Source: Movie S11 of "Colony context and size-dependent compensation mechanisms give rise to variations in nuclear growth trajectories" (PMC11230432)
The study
The authors film human induced pluripotent stem (hiPS) cells, which grow as tightly packed epithelial monolayer colonies, in 3D for two days. They segment and track the nuclei to measure how nuclear size and shape vary between nuclei and over time.

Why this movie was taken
It is part of the basic description of nuclear shape in three untreated colonies, named Small, Medium and Large by starting area. This is the Large colony (about 110,800 µm² at the start), filmed from day 3 after plating without a media change. The WTC-11 line carries mEGFP-tagged lamin B1, which marks the nuclear lamina; the lamina disassembles in mitosis. The movie shows no raw fluorescence: each shape is a maximum projection of a 3D nuclear segmentation, seen from above. Colour gives nuclear height, from cyan (4 µm) to magenta (11 µm). Apparent size and shape in projection can mislead. Grey is not explained; it probably marks nuclei excluded from analysis, such as those touching the image edge. Images every 5 min; printed clock 00:00 to 47:20 (h, m). Scale bar 100 µm.

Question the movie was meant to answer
How is nuclear height distributed across the colony, and does this change with time?

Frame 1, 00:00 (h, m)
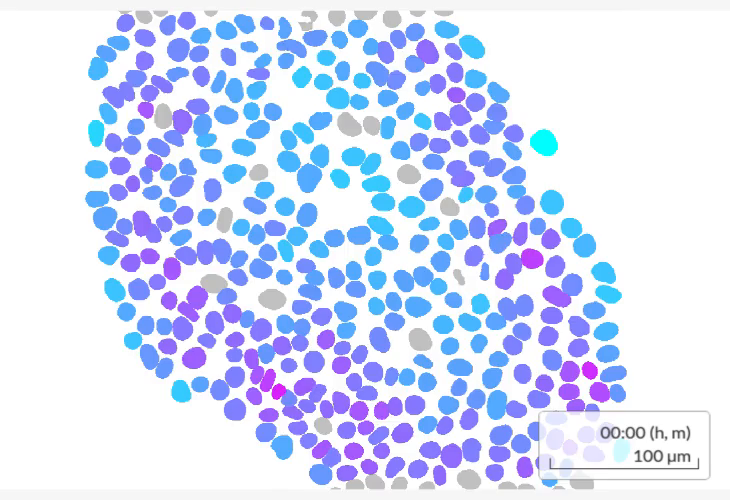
These hiPS cells form a one-cell-thick epithelial sheet, joined by cadherin junctions and anchored to matrix below, and each shape is one nucleus outlined by its lamin B1 shell. In epithelia generally, nuclear height tends to follow cell height: crowded cells become narrow and columnar and their nuclei stand tall, whereas spread cells flatten their nuclei, probably through actin tension and a lower apical surface. As cells proliferate over two days, packing should rise, so the movie asks where tall and flat nuclei lie and whether that pattern lasts.

At the start, height already varies with position. Nuclei at the free margin are mostly flat, consistent with cells that lack neighbours on one side and can spread; the flattest belongs to a cell almost detached from the colony's edge. A few cells inward, nuclei are taller, most clearly in a band along the lower flanks, where they are also closely packed. The middle holds flatter, more widely spaced nuclei, so the colony is not simply tallest at its centre.

Empty patches there need not lack cells: they may hold spread cytoplasm, or mitotic cells whose lamina has dispersed. Scattered interior nuclei without a height value were probably excluded for reasons other than touching the image edge. One frame cannot show whether crowding causes this pattern.

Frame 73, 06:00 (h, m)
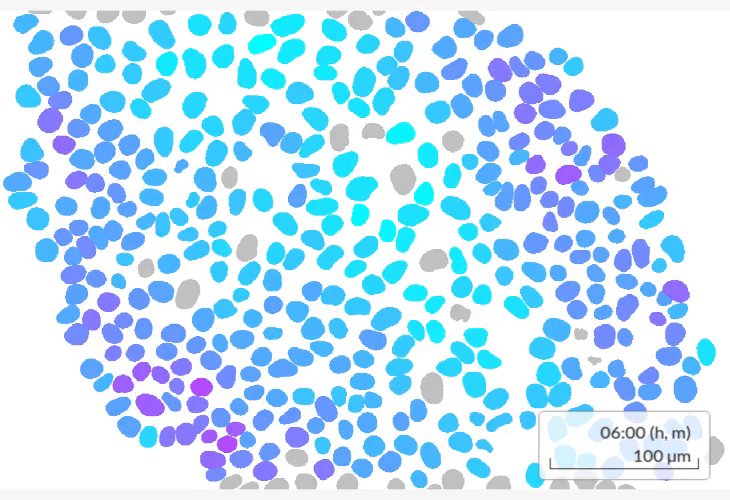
The colony is spreading faster than division fills it, so its cells thin out and their nuclei flatten. Both free flanks advance outward by roughly 50 µm in six hours, which means expansion rather than drift. The bare patch in the middle fills within about two hours, after which interior nuclei become flatter, broader in outline and more widely spaced. Marginal cells probably crawl outward and pull on followers through cadherin junctions, although relaxation of a compressed sheet would look similar.

Flattening is uneven. The tall band on the lower-left flank first intensifies at about one hour, then contracts to a cluster near the margin, and a looser patch of tall nuclei remains on the opposite flank. The flattest nuclei now run through the interior, while many marginal ones have intermediate heights, so the early flat rim has faded. The packing increase I expected from proliferation has not appeared; so far density has fallen, and height with it, which supports but does not prove a crowding link.

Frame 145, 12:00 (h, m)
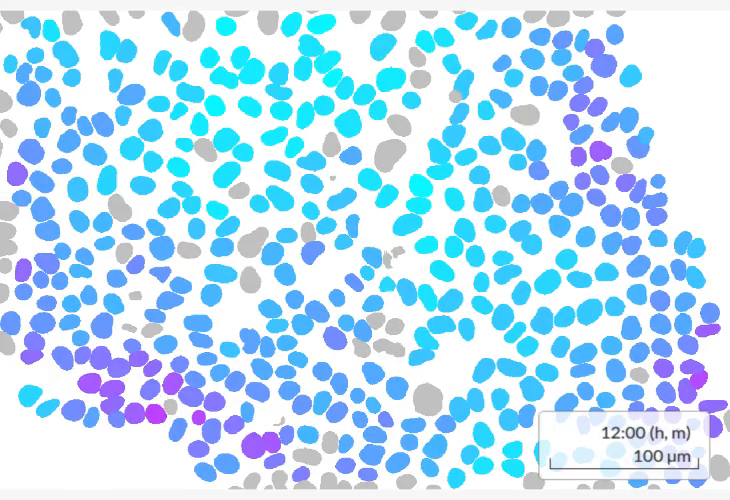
The colony holds its height pattern while it goes on spreading: nuclei stay tall just behind the free margins (about 6.7 µm) and flat deep inside (about 5.4 µm), and the average barely moves, from about 6.1 to 6.0 µm. Nuclear density also stays near 25 per 10,000 µm², so division now roughly keeps pace with spreading, which fits packing setting height.

The upper right flank does not advance steadily. It first draws in by up to about 25 µm by 08:00, as its broad patch of tall nuclei condenses into a narrow strip near the margin; it then moves out again, ending roughly 20-40 µm beyond its 06:00 position, while cells farther down that side shift much less. Retraction together with crowding suggests local contraction, but the outlines cannot show forces. The left flank moves out of the field. The lower-left tall domain persists, peaking near 09:00, as its margin moves outward.

Several unusually large interior nuclei without a height value persist throughout, so they are not mitotic at this stage; they are probably polyploid or otherwise excluded outliers. Brief irregular fragments could be dying nuclei or laminae breaking down or reforming in mitosis.

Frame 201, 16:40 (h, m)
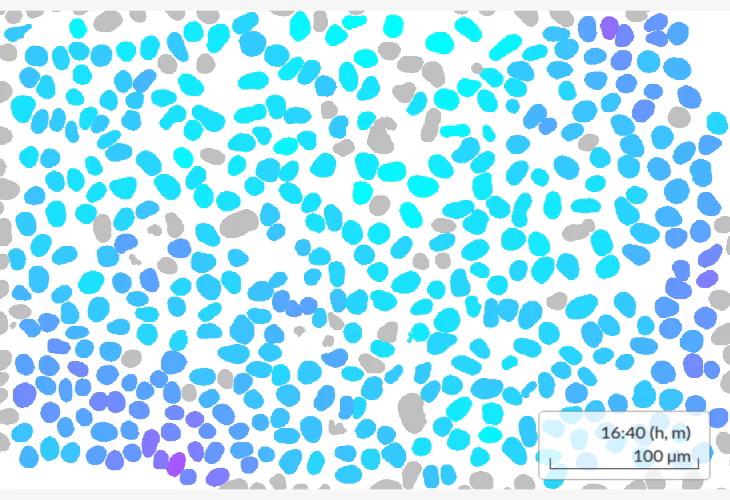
Spreading now flattens the tall margins as well as the interior, so height evens out at a lower level, with the average falling from about 6.0 to 5.5 µm. The right flank moves outward by roughly 30-45 µm and the lower-left one by roughly 20-40 µm, while the large unmeasured interior nuclei shift far less, so the sheet between them is probably being stretched or relaxing rather than drifting. These landmarks also suggest that the interior nuclei flatten largely in place.

The loss is neither steady nor simultaneous. On the lower-left flank, tall nuclei persist beyond 13:35, and others appear farther up that side around 14:20-15:05. That upper group flattens by 15:55, while the marginal band dwindles to a small cluster; this coincides with the margin's main advance there after about 14:20. The rapid drop suggests a local release of crowding or contractility, although some tall cells may leave the field. The right strip fades to intermediate heights.

The marginal strip of tall nuclei was therefore temporary, so any pile-up or contraction that made it was not a stable arrangement.

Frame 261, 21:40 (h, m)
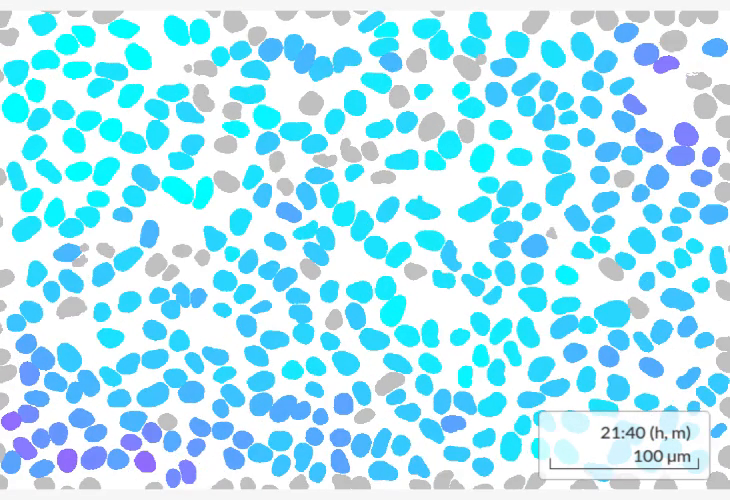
Flattening has slowed, and the colony is redistributing height more than losing it. The lower-left flank regains a compact group of tall nuclei by about 18:20, which later thins toward the edge of the field, so the release I described there was not lasting. The flattest nuclei become concentrated in the upper-left interior, while the central nuclei become more mixed in height. Down the right flank, heights keep falling as the margin leaves the field, except near the upper right, where gaps open after 20:15. In the paired lamin B1 recording of this colony these gaps hold mitotic cells, seen as hazy rings of dispersed lamin: small nuclei fill the first by 21:10, and at 21:30 two rings lie in a second gap, beside tall nuclei. Cells are thus rounding up there rather than pulling apart, and may squeeze their neighbours; in other epithelia, rounding cells push against lateral confinement [PMC4696517].

Small taller nuclei also appear briefly in the flat interior, such as a pair at 17:30 where an irregular outline lay earlier. They are probably new daughters that flatten after mitosis. A very large unmeasured nucleus indents by 19:35 and breaks up at 19:50, and its lamin forms a ring at 20:00-20:15. So such outsized nuclei can enter mitosis; whether this division succeeds is unclear.

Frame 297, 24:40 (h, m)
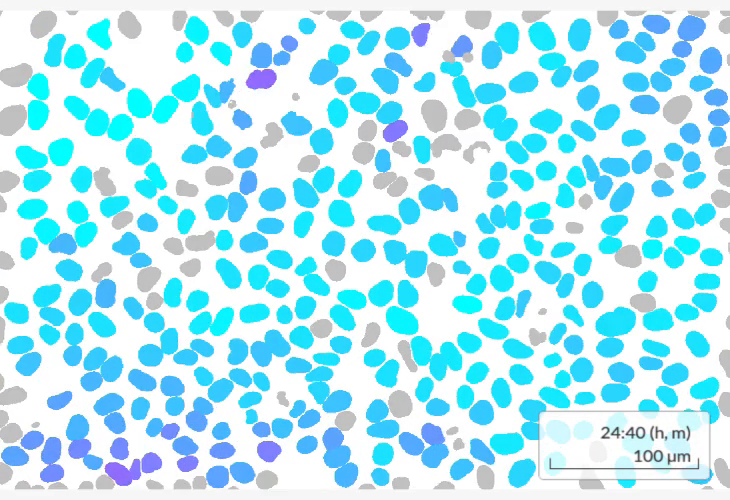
The colony keeps trading height locally while its average changes little. The upper-right gap was a burst of division: several hazy lamin rings of mitotic cells occupy it in the paired recording at 21:55-22:10, when tall nuclei and broken outlines surround it, and by 22:40 small, closely packed, tall nuclei lie there, most of them probably daughters. This cluster then flattens to intermediate heights by 24:10-24:40, as newborn nuclei growing and neighbours spreading would predict.

The lower-left tall domain strengthens near 22:10, then weakens into a loose margin band. The upper-left interior stays flattest, although it develops wider spaces, and nuclei on the lower right become flatter.

Individual nuclei also break the regional pattern. One above the central unmeasured group grows taller from 23:40 to 24:40 with its lamina intact, through rounding or local squeezing. Of two extremely tall outlines at 24:10, the one near the top marks a compact, bright lamin body that is still beside its neighbour at 24:40, probably a dying remnant; the other, with a hole, is gone by 24:25 and could be mitotic breakdown, death or missegmentation. Neither says much about crowding.

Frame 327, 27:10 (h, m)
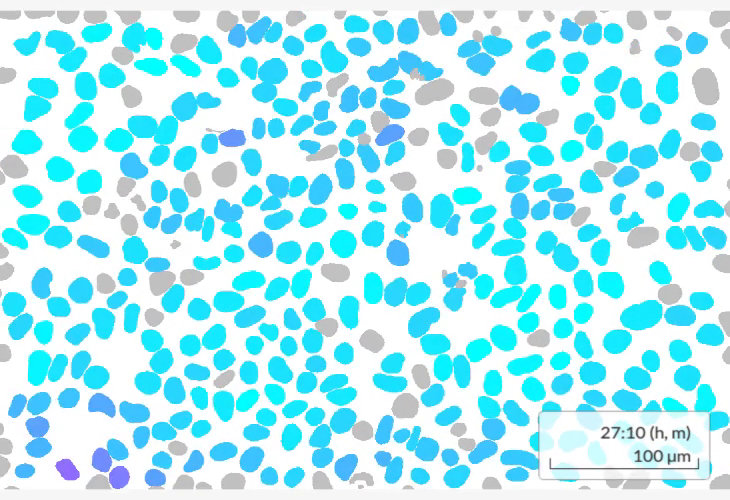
The colony is flattening again, mainly in its remaining taller domains, so height becomes more even; the average falls from about 5.3 to 5.0 µm. The lower-left domain stays tall until about 25:30, then shrinks to a few nuclei around a newly opened space, where the paired lamin B1 recording shows the hazy rings of mitotic cells at 26:55-27:10. Nuclei at the far upper right also flatten, while nuclei on the right move outward by roughly 10-20 µm and central ones move less, which fits continued spreading. In the upper middle, where several cells were in mitosis around 25:10, small, closely packed nuclei fill a sparse patch by 25:55, then lose their height, as the earlier refilled gap did.

One sequence supports height change linked to mitosis. A nucleus on the right is taller at 25:55, its outline is missing at 26:20, and two small nuclei lie there at 26:45, enlarging by 27:10. This probably shows rounding, lamin B1 dispersal and daughter nuclei re-forming. The nucleus that rose above the central unmeasured group, however, is lower again by 25:10 with its lamina intact, so not every rise leads to division. Brief, extremely tall outlines at 26:20 and 26:45 remain ambiguous. Height here thus seems to combine regional packing with the cell cycle.

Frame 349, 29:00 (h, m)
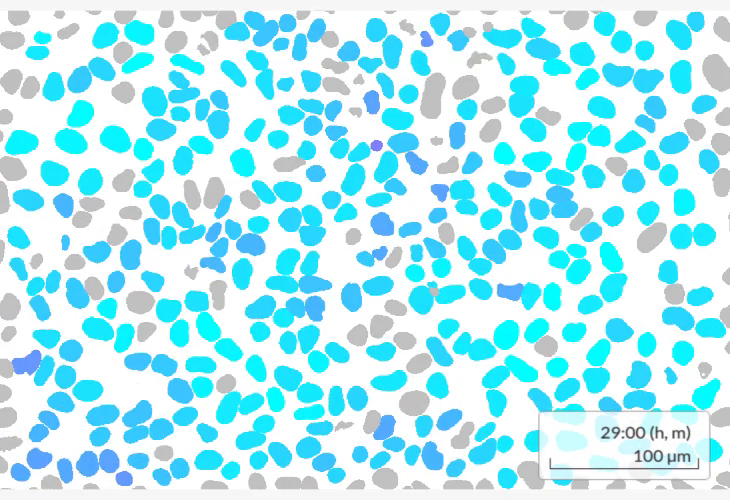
The colony's overall height barely changes; its lower-left tall group loosens, and most new variation comes from single cells and small clusters. On the lower left, the very tall nuclei at the start give way to a row of intermediate heights by 29:00. The space beside them, which held mitotic cells, now contains small nuclei, probably daughters, so their neighbours may have been squeezed while the mitotic cells were rounded. Nuclei on the right shift outward only about 5-10 µm, so spreading continues weakly.

A second sequence is mitosis. A slightly tall nucleus on the left at 27:20 is missing by 27:30; in the paired lamin B1 recording its lamin becomes a hazy ring by 27:45 and stretches by 27:55. Small, tall outlines lie there at 28:05 and small, flatter nuclei at 28:25. In the upper left, a cluster of small, taller nuclei at 28:25 spreads and flattens by 29:00, probably after recent divisions.

A tiny, extremely tall outline at the upper right lasts from 27:45 to 28:25, and another in the upper middle from 28:25 to 29:00. Both mark compact, bright lamin bodies that were already present earlier, so they are probably remnants of dead cells, not newborn nuclei.

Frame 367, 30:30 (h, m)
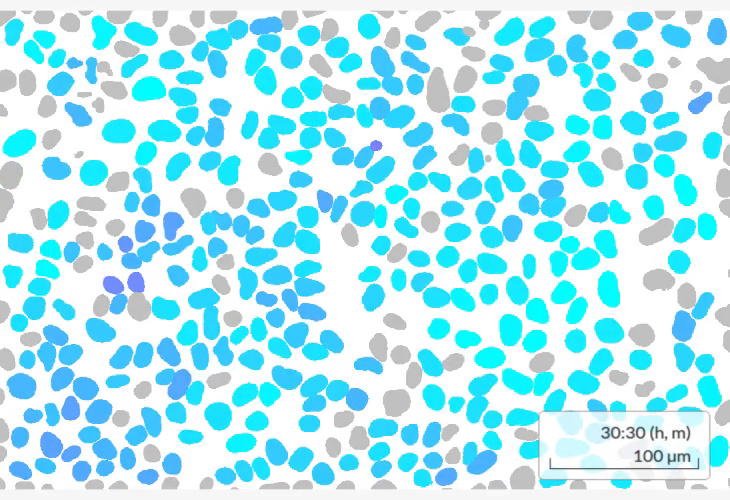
The colony regains height on its left while its right interior stays flat. The lower-left domain strengthens from about 29:45, and a new tall patch forms inward of it by 30:00. There, two nuclei draw together between 29:30 and 30:00 and stay tall through 30:30, which favours local crowding. Nearby, a broken outline at 29:45 is followed by a small, tall pair at 30:00; the paired lamin B1 recording shows a mitotic cell there at 29:45, so division adds to the crowding.

A bare strip widens to about 30 µm at the centre, with closely packed nuclei on its left side. Few cells divide in it (one mitotic ring appears by 30:30), so mitosis does not account for most of its width. Contraction and separation of cells could both produce it, but membranes are unseen.

The extreme height at 30:00 is probably missegmentation: a fragment had overlain that nucleus since 29:00. The tiny tall outline in the upper middle neither grows nor flattens and is a compact, bright lamin body, which supports a dying or extruded remnant.

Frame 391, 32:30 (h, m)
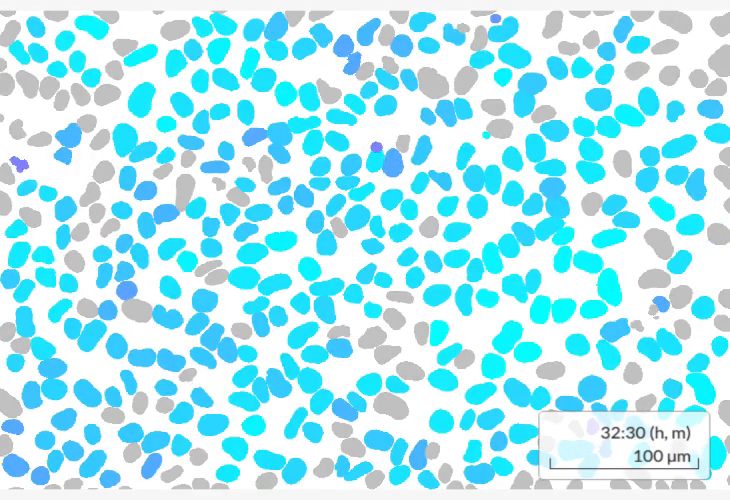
The colony is relaxing the local crowding that built up by 30:30, so its height evens out again. The bare central strip narrows from about 31:10 and is occupied by nuclei by 32:30, while the closely packed, taller nuclei on its left spread apart and flatten. This favours reversible contraction and spreading over a lasting tear. Division may help fill it: small fragments near the strip at 31:30 are followed by small, taller outlines at 31:50. The inward left patch also dwindles, leaving one clearly tall nucleus beside the large unmeasured one, and the lower-left domain thins toward the field's edge.

A notched nucleus in the upper left rises to about 8 µm at 31:10-31:30, drops to about 6 µm by 31:50, and only an irregular remnant lies there by 32:10. This is mitotic entry: in the paired lamin B1 recording its rim folds brightly, breaks up at 32:10 and gives way to hazy, dispersed lamin at 32:30. Height thus rises before the lamina breaks. The tiny tall outline in the upper middle hardly moves as neighbours rearrange, further supporting a remnant outside the sheet.

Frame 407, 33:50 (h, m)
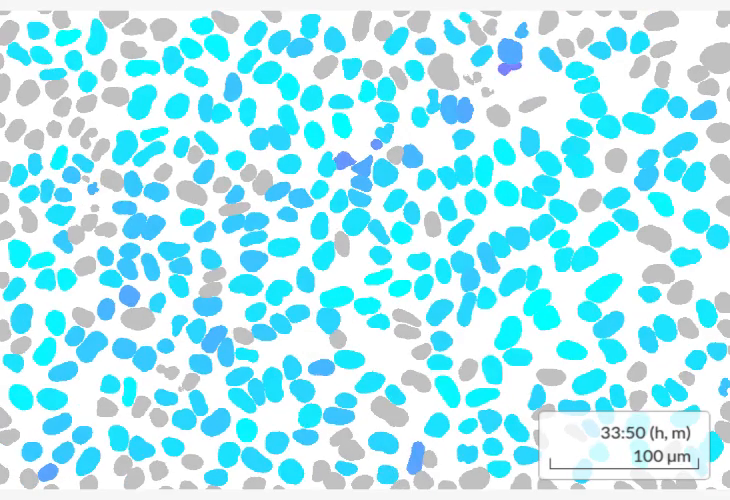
The colony's average height hardly changes, because relaxation in some places is offset by local crowding around dividing cells. The lower-left domain flattens to a few taller nuclei and the right interior stays among the flattest. In the upper right, nuclei bunch and grow taller from about 33:10, and a space lies beside them by 33:50. A smaller space in the lower-left interior, clearest near 33:10, has tall nuclei on its edge by 33:25 and is largely refilled by 33:50. The paired lamin B1 recording shows mitotic cells in both: two hazy rings in the lower-left space at 33:10, and cells with broken or dispersed lamina in the upper-right one at 33:50. So taller nuclei beside a short-lived space probably mark neighbours pressed by rounding mitotic cells, although crowding could also precede the divisions.

The bare patch on the left, where a cell was dividing at 32:30, contains small, flat nuclei by 33:50, at least partly daughters.

Next to the tiny remnant in the upper middle, another irregular outline stays tall from 32:45 to 33:50, too long for typical mitotic breakdown. It coincides with bright lamin fragments, so it is probably a dying cell. The flat neighbour narrows and becomes angular, perhaps squeezed by it, while the tall nucleus beyond broadens and flattens.

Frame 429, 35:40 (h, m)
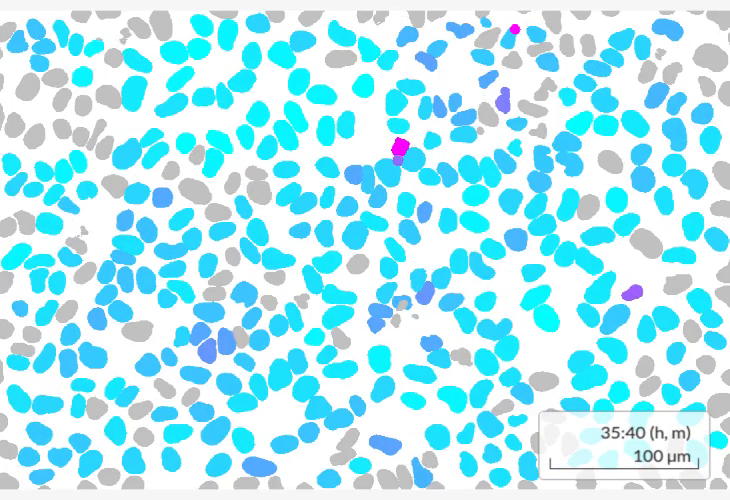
The colony refills the upper-right space while crowding shifts elsewhere, so its overall height changes little. Mitotic cells still occupy that space in the paired lamin B1 recording at 34:20-35:00, together with bright debris, and by 35:40 small nuclei lie in most of it, so it was a round of divisions, with some cell death, and not a tear. Nuclei just to its right are slightly taller. The upper-left interior remains among the flattest areas.

In the left interior, packing seems to precede height. Nuclei line up side by side at intermediate height by 34:45-35:05, then become a tall cluster by 35:40, as expected if neighbours squeeze them, though the cell cycle could contribute. Nearby, a notched nucleus grows taller at 35:20 and is missing at 35:40, probably as its lamina disperses in mitosis; no daughters are visible yet.

Fragments and small, taller outlines in the centre are a mixture, since both mitotic rings and bright, granular debris lie there. The tiny upper-middle remnant now shifts past a flat neighbour, so it is not fixed as I implied; hazy lamin material beside it probably accounts for the extremely tall outline that appears there.

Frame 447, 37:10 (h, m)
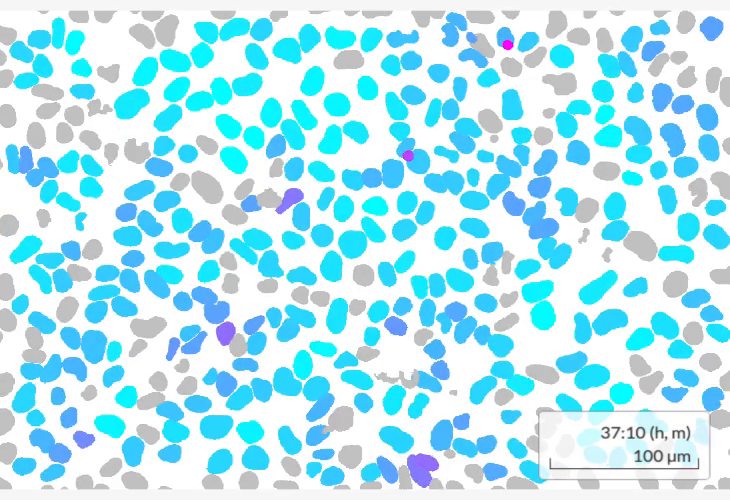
The colony gains height in several places now that spreading has stopped, with the average rising from about 5.1 to 5.3 µm. Nuclear tracks show no further stretching of the sheet and a slight compression, of about 1-2% in area. Nuclei bunch and grow taller at the far left, right of centre and in the upper right, whereas the upper-left interior stays flat. The right-of-centre space beside them holds mitotic cells in the paired lamin B1 recording, so rounding cells may add to the squeeze. The left-interior cluster peaks near 36:25-36:40, then separates, leaving fewer tall nuclei.

One cell shows mitotic entry: a flat, notched nucleus left of the central unmeasured ones rises by 36:55 and is an irregular outline by 37:10, as its lamin B1 shell breaks up. Another irregular outline, just beyond that group, is different: an ordinary flat nucleus crumples by 37:10 into very bright lamin, without dispersing into a ring, which fits apoptosis. The new lower-central space holds several mitotic rings, and bright fragments as well.

The extremely tall outline beside the upper-middle remnant is gone by 35:55, yet the remnant persists beside hazy lamin material, so both probably come from dead cells above the sheet.

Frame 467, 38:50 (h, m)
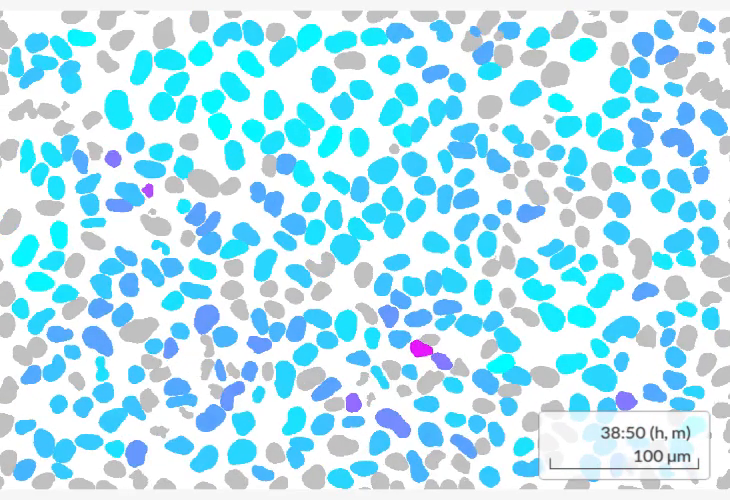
The colony adds cells almost in place and grows taller as it does so. The sheet neither stretches nor shrinks, and large unmeasured nuclei stay within about 5-10 µm of their earlier positions, yet more small nuclei fill it, including the lower-central space. Packing and height rise together: the average climbs from about 5.3 to 5.5 µm, with gains in almost every region and the largest on the lower right, even though the left-interior cluster flattens and the upper-left interior stays lowest.

Right of centre, the tall cluster persists until about 38:15, then gives way to small unmeasured nuclei, several preceded by fragments. The paired lamin B1 recording shows successive mitotic rings there, so this is a round of divisions in crowded cells. On the lower right, a nucleus grows taller and notched by 37:25, breaks up by 37:35 and leaves a ring of dispersed lamin; the small, flat nuclei beside it at 38:00 are daughters of a neighbour that entered mitosis earlier.

The extremely tall outline near the lower-central space, present since about 38:10, coincides with a bright, irregular lamina and remains ambiguous. The upper-middle remnant loses its height value after 38:35 but persists as a compact, bright body, so it is not breaking down.

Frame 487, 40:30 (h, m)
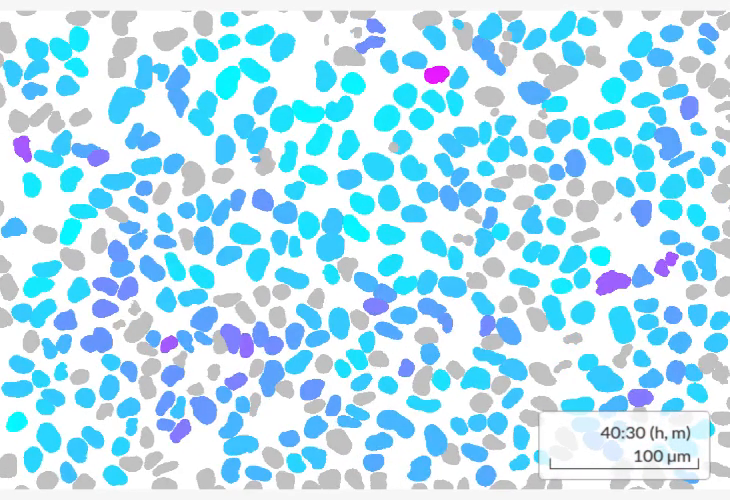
The colony goes on gaining height, chiefly along its upper left and down its right side, while the lower left changes little overall. Nuclei hardly shift and the sheet has stopped spreading, so this is local crowding and division in place. The flat upper-left interior loses ground: nuclei along its left side narrow, crowd and reach intermediate height by 40:15-40:30, although the tallest outlines there lie on bright debris. A compact taller group persists at the lower left from about 39:55.

On the right, a space opens as the curved unmeasured nucleus shortens after 39:40 and disappears. The paired lamin B1 recording shows it become a mitotic ring by 39:55, with another mitotic cell alongside, so this large nucleus divides or tries to. Small, tall outlines border the space, and a very tall, ragged outline at 40:30 lies where a large nucleus, still flat at 39:55, has begun to break up its lamina, which fits mitotic entry. Below, a nucleus condenses at 39:15 into a very bright mass and leaves bright granules, which is probably a death, beside small nuclei that are rounded and lower by 40:30.

The extremely tall nucleus in the upper middle rises, falls and rises again between 39:25 and 40:15. Hazy lamin material overlies it, so this is debris raising the measured height.

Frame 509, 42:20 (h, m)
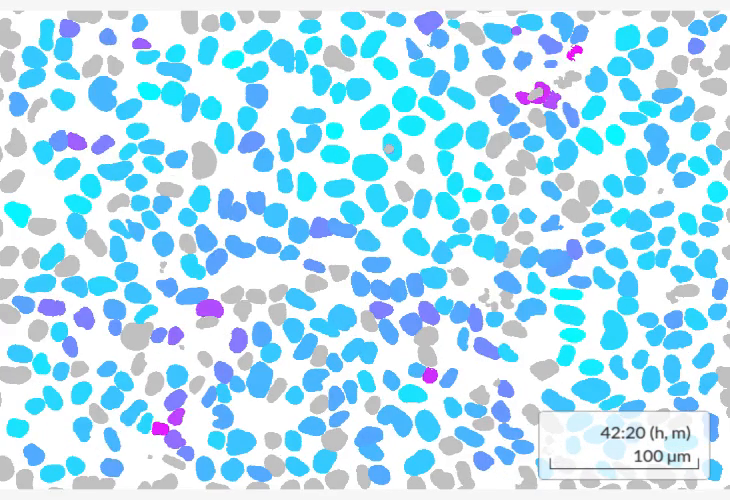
The colony closes the right-hand space while new spaces open elsewhere, so it redistributes packing and height with little overall gain. Nuclei bridge the right-hand space by 41:25, many of them small and irregular like newborn nuclei. The ragged, very tall outline is gone by 40:50, when the paired lamin B1 recording shows a mitotic ring in its place, so that height came with mitotic entry.

Just below, four short, broad nuclei line up from 41:25 yet remain among the flattest. Some may be daughters, because a fragment there at 40:30 is followed by small, flat nuclei at 40:50. Close alignment is therefore not enough to raise height; these cells may have spare room beside them.

Left of centre, a bare strip widens by 42:20 beneath a row of bunched, somewhat taller nuclei. Mitotic rings occupy it from 41:50, so rounding cells, more than contraction, probably open it and press the row. A tall column forms at the lower left by 42:00, again next to a mitotic cell, whereas the upper-left gain largely relaxes by 41:25. The extremely tall, ragged outline at the upper right covers bright, crumpled lamin debris, so it is merged segmentation around dying cells and not mitosis.

